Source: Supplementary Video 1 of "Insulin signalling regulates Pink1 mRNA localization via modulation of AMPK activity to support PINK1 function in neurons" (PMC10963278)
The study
The authors image Pink1 mRNA, which encodes the mitochondrial damage sensor PINK1, in cultured mouse neurons. They test whether the energy-sensing kinase AMPK and insulin signalling affect where this mRNA is found and how PINK1 works.

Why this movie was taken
It is a live time-lapse accompanying the drug experiments on AMPK. A primary mouse hippocampal neuron was treated with 20 µM Compound C (CC), an AMPK inhibitor that can also affect other kinases. Green is tagged Pink1 mRNA, made visible by the MS2/PP7-split-Venus method; magenta is mitochondria labelled with mitochondrially targeted mRaspberry. It is a single merged panel, with no untreated cell shown. Filming started 20 min after CC was added, with one image every 30 s; the printed clock (min:s) runs from 20:00 to 27:00 over 15 frames. The white arrowhead marks one Pink1 mRNA dot to follow. Scale bar 10 µm.

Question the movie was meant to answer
Where are the Pink1 mRNA dots relative to the mitochondria during this period of CC treatment, and does that change over time?

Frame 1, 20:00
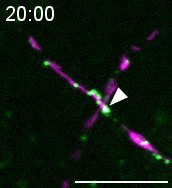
The neuron has thin processes, apparently two crossing here, in which mitochondria lie as separate rods. PINK1 protein is degraded within minutes in healthy mitochondria, so a neuron cannot easily supply distant mitochondria from the soma. Earlier work showed that neurons instead carry Pink1 mRNA on mitochondria, tethered through the outer-membrane protein SYNJ2BP and its RNA-binding partner SYNJ2a, so PINK1 can be made locally. In the reporter, the two Venus halves complement each other when their coat proteins bind neighbouring hairpins on the tagged transcript, so a dot reports one or more mRNAs. Compound C tests whether this association needs AMPK activity: if it does, dots should separate from mitochondria; if not, they should stay and move with them.

After 20 min of drug, most bright Pink1 mRNA is still on or against mitochondria. Several dots line the long mitochondrion, with a cluster near the crossing, and the arrowed dot sits at its tip, overlapping it but projecting past the end. The thick mitochondrion farther along carries a dot on its body and others beside its thin tail. A few fainter dots have no visible mitochondrion. Overlap at this resolution cannot prove tethering, and without a pre-drug view, earlier loss cannot be judged.

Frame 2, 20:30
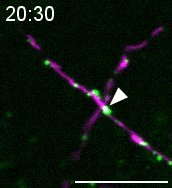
Mitochondria are being reshaped within 30 s while most Pink1 mRNA keeps its place on them. The thick mitochondrion has narrowed, and a thin strand now bridges the roughly 2 µm gap between it and the arrowed dot. Motors probably drew the strand out along microtubules, moving matrix from the swollen body into it, though a thin mitochondrion sliding in or a focus shift could look similar. Contact at this resolution does not show fusion with the long mitochondrion.

The arrowed dot stays at the long mitochondrion's tip, now between the two. The dot on the thick body barely moves, so it lies where the body tapers as matrix redistributes around it. The cluster near the crossing is reduced to a rounder dot with a smaller one about 0.75 µm away, and the mRNA that lay between it and the arrowed dot is no longer visible. Pink1 mRNA signal along this mid-section fell by about a quarter, so some mRNA probably left focus or moved off, rather than all drawing together. On the other process, a faint dot noted earlier without a visible mitochondrion now sits on a dim strand, so that gap was not evidence of release. No clear separation has occurred over this interval.

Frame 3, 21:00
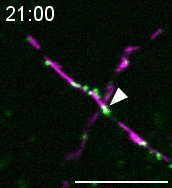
The thin strand has withdrawn from the arrowed dot, reopening a gap of just over 1 µm, so its contact with the long mitochondrion was brief and gave no sign of stable fusion. Its matrix now fills a thicker stub on the neighbouring mitochondrion, consistent with retraction, though focus could still hide a thin connection. The arrowed Pink1 mRNA stayed with the long mitochondrion's tip, as expected if it is held there rather than caught between the two.

The long mitochondrion has thinned and dimmed just before the crossing, leaving brighter matrix on either side. This may be a constriction before fission, or simply matrix moving aside, and the far stretch has brightened by roughly three-quarters; a continuous outer membrane would not show. Pink1 mRNA gathers here: one dot has stretched into a streak, and a separate dot has appeared beside the thin stretch, its origin unclear. The cluster has spread into distinct dots, and most of the mid-section signal missing at 20:30 is back, so that dip was probably focus rather than departure. These dots remain beside the mitochondrion, which is local rearrangement rather than clear release.

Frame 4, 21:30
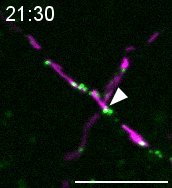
Mitochondrial matrix has withdrawn from the tail of the neighbouring mitochondrion, leaving its Pink1 mRNA as the first dots in this movie to look plausibly detached. The stub drew in by about 0.5 µm and the visible tail was lost, while the tail's dots stayed within about 0.3 µm and the dot on the body stayed put. Here the matrix, more than the mRNA, appears to have moved, and an emptied tubule whose outer membrane still carries the mRNA would look the same.

The thin stretch of the long mitochondrion has become a gap of about 0.5 µm. That strengthens the case for fission, although in other neurons the inner compartment can constrict reversibly and independently of the outer membrane (PMC5472732). The brightest mid-section mRNAs lie against the matrix on the far side of the gap, with only a fainter dot at its near edge, so the break has not stranded them.

The arrowed signal has resolved into two lobes, one on the tip and one projecting beyond it, perhaps separate mRNAs beginning to part.

On the crossing process, a faint dot shifts about 1.4 µm along its dim mitochondrion, and another moves about 0.9 µm from the body of the bright mitochondrion to its edge, so association need not mean a fixed position. The mitochondrion nearer the crossing now reaches this bright neighbour, but fusion is not shown.

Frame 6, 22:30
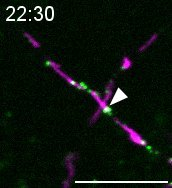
Mitochondria keep extending, withdrawing and parting, and Pink1 mRNA mostly stays with them or is met again by returning matrix. The gap in the long mitochondrion stays open, narrowing to about 0.3 µm at 22:00 and widening to about 0.7 µm by 22:30. A bright mRNA sits in it at 22:00 and a dimmer one at 22:30, but matrix ends so close on either side that a collapsed, still connected tubule could carry them as well as fission could leave them behind. The neighbouring mitochondrion was still at 22:00, then put out another thin strand, reaching the site of a faint dot previously without matrix. Beyond its body, the brightest dot now lies about 1 µm closer, though its identity is uncertain.

The arrowed mRNA stays at the tip and its lobes have merged, so they were not parting.

On the crossing process, the dim mitochondrion has separated into parts nearly 4 µm apart, by fission or by overlapping mitochondria moving away. The faint dot appears to travel with the departing part, better evidence of attachment than overlap alone.

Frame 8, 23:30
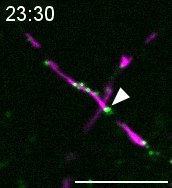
The long mitochondrion has regained a continuous matrix, and the Pink1 mRNA in its gap again lies on or against it. The gap persisted at 23:00 and closed by 23:30 with the dots nearly in place. As it closed, the mid-section's matrix signal rose by about 40%, and the stretch leading to the arrowed tip lost a nearly equal amount. Matrix therefore probably flowed back through the gap, which favours a collapsed but connected tubule, though fission followed by refusion could look the same. The mRNA in the gap was probably never released.

The arrowed mRNA holds the tip through another brief visit by the neighbouring mitochondrion: its strand reached the dot at 23:00, then withdrew more than 1 µm without taking the mRNA. More of the dot now projects past the matrix, but contact remains. Beyond the neighbour's body, the brightest free dot lies about 0.6 µm farther away, still without visible mitochondrion.

On the crossing process, the rod beyond the bright mitochondrion shed a small piece, which vanished as the bright mitochondrion grew a point toward it, perhaps by fusion or a focus change. The dim mitochondrion under the crossing extended about 0.7 µm, while a faint dot on its other half stayed put.

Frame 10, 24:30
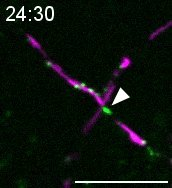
The long mitochondrion has drawn its matrix back about 0.5 µm from the arrowed Pink1 mRNA, which stayed nearly in place and for the first time shows almost no overlap with it. Overlap shrank by 24:00 and was essentially gone by 24:30, so matrix retreated rather than mRNA travelling away. The stretch behind the tip lost about a third of its matrix signal while the mid-section gained about a quarter, so the matrix appears to be shifting back along the tubule that has just refilled. This could be an early release, but the dot still abuts the tip, and an outer-membrane sleeve emptied of matrix could still hold it. The neighbouring mitochondrion has not taken the mRNA up: its thin tip still stops short of it.

At its other end, the long mitochondrion is newly joined by a faint matrix strand to the mitochondrion beyond, probably an extension toward contact, though fusion is not shown. The Pink1 mRNA at that junction shifts about 0.4 µm along the long mitochondrion, away from the strand, and the mid-section dots move 0.2–0.3 µm the same way, all without leaving it, so there is no general loss from mitochondria.

On the crossing process, the faint dot on the dim mitochondrion now lies at its edge, a shift of 0.2–0.3 µm, near the resolution limit.

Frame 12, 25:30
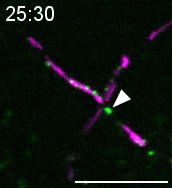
The arrowed Pink1 mRNA has now separated visibly from mitochondrial matrix on the process it was riding. The long mitochondrion still touched it at 25:00, but by 25:30 its tip had withdrawn, opening a gap of about 0.5 µm while the mRNA shifted only 0.1–0.2 µm. This strengthens the case for release, perhaps through a weakened tether, but a matrix-free membrane sleeve could still hold it. The dim crossing mitochondrion also lies almost against it. The neighbouring mitochondrion drew back about 0.7 µm, leaving faint mRNA at its former tip. On the crossing process, a faint mRNA that had sat at the bright mitochondrion's edge now lies about 0.3 µm off it; here the mRNA itself seems to have moved, though the gap is near the resolution limit.

Elsewhere the long mitochondrion keeps its mRNA. Two mid-section dots appear to slide roughly 0.5 µm apart along it, suggesting mobile attachment, though identities could be swapped. At its far end, the strand seen at 24:30 was still there at 25:00 but broke by 25:30, so that contact was transient; the junction mRNA stayed with the long mitochondrion.

Beyond the neighbour, the unaccompanied mRNA resolved into two dots, then one compact dot, by merging or loss from focus.

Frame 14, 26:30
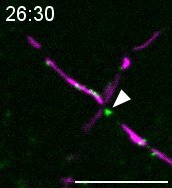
The arrowed Pink1 mRNA stays apart from the long mitochondrion while another lone mRNA gains a mitochondrial partner, so dots without matrix need not remain alone. The arrowed dot has drifted about 0.2 µm farther from a nearly stationary tip, with the gap reaching about 0.8 µm at 26:00 and remaining about 0.7 µm at 26:30. That favours release, although the dim crossing mitochondrion still lies close and an unlabelled membrane sleeve remains possible.

Beyond the neighbouring mitochondrion, a short dim rod appeared beside the free mRNA at 26:00 and was longer and brighter by 26:30. It probably moved in or rose into focus. The mRNA shifted only about 0.3 µm and now overlaps its edge, which could be capture or chance proximity.

On the long mitochondrion, one mid-section dot appears to slide about 0.5 µm toward the crossing and close up on another that moved only about 0.2 µm, neither leaving it, supporting mobile attachment. On the crossing process, a slender mitochondrion advanced about 2 µm, mostly after 26:00, so Compound C has not stopped mitochondrial transport.

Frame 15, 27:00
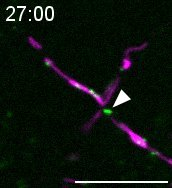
The arrowed Pink1 mRNA ends the movie apart from the long mitochondrion, after about 90 s without matrix overlap, although the tip has edged back about 0.2 µm and the gap has narrowed to about 0.5 µm. That persistence favours release, but the dot has stretched lengthwise and its edge comes close to the dim crossing mitochondrion. It was similarly elongated at 26:00 and round at 26:30, so its shape fluctuates, through separate mRNAs shifting or motion during exposure; handover is not shown. The neighbouring mitochondrion has again sent a thin strand about 1.2 µm toward the dot without clearly reaching it.

At its other end, faint matrix bridges this neighbour to the recently arrived rod. The mRNA there stays in place against the strand, making association more plausible than at 26:30, though fusion is unproven. On the crossing process, the slender mitochondrion advanced nearly 2 µm and bent into contact with its bright neighbour.

Most bright mRNA still accompanies mitochondria, so this period shows selective separation rather than wholesale loss. Without an untreated cell or pre-drug view, it cannot be attributed to AMPK inhibition.

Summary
PINK1 protein is short-lived, and earlier work showed that neurons carry Pink1 mRNA on mitochondria through SYNJ2BP and SYNJ2a, so PINK1 can be made far from the soma (PMC12858718). Here, after 20 min in Compound C, most bright Pink1 mRNA still lay on or against mitochondria. The mitochondria were restless: the neighbouring mitochondrion sent thin strands toward the arrowed mRNA (20:30, 23:00, 27:00), and the long one had a matrix gap of about 0.3–0.7 µm in its mid-section from 21:30 to 23:00, which refilled by 23:30 with its mRNA nearly in place. That was probably a collapsed, refilled tubule rather than release.

The refilling and the arrowed mRNA's separation look like one process. From 23:00 the mid-section gained roughly the matrix signal that the stretch behind the tip lost. The arrowed mRNA held the tip until overlap was nearly lost at 24:30. The two touched at 25:00, were separated by a gap at 25:30, and stayed apart through 27:00. Other mRNAs slid along the long mitochondrion, and a lone mRNA beyond the neighbour met an arriving one (26:00–27:00). Mitochondrial movement continued throughout.

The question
The movie answers this partly. Pink1 mRNA began mostly on mitochondria (20:00), and much of it remained there at 27:00. The clearest change is the arrowed mRNA, which overlapped the long mitochondrion's tip at 20:00 and 21:00, only partly at 23:30, and not at all at 25:30 or 27:00. Its separation came mainly from matrix retreating about 1 µm, and by 27:00 its edge lay close to the dim crossing mitochondrion. A fainter mRNA on the crossing process moved from the bright mitochondrion's body to its edge (21:30) and lay about 0.3 µm off it at 25:30. Another changed the opposite way, lying alone at 25:30 but against matrix at 27:00. Position therefore changes for individual mRNAs, without wholesale loss. One neuron, with no pre-drug or untreated view, cannot link this to AMPK.

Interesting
The arrowed mRNA barely moved after separating, drifting only tenths of a micrometre in 90 s. It may be held by an emptied outer-membrane sleeve, ER, an endosome or the cytoskeleton. I am confident it stayed put, but not about what holds it. Outer-membrane, ER and endosome markers imaged with the mRNA would distinguish these.

Matrix thinned and refilled where several Pink1 mRNAs sat alongside (21:00–23:30). In other neurons the inner compartment constricts reversibly, independently of the outer membrane, at ER contacts (PMC5472732). Such sites might also gather mRNA, but one event could be coincidence. Imaging ER and Drp1 across many such sites, against randomly chosen positions, would test this.

Pink1 mRNA signal fell throughout, to about a third at the long mitochondrion's far end and in its mid-section, and to about half in the arrowed dot, while total matrix signal stayed within about 15%. Since dots on and off mitochondria all dimmed, bleaching is the simplest explanation, with focus contributing; mRNAs leaving clusters singly remains possible. This also means faint released mRNA could be missed late in the movie. Intensity tracking in vehicle-treated and Compound C-treated neurons would test it.

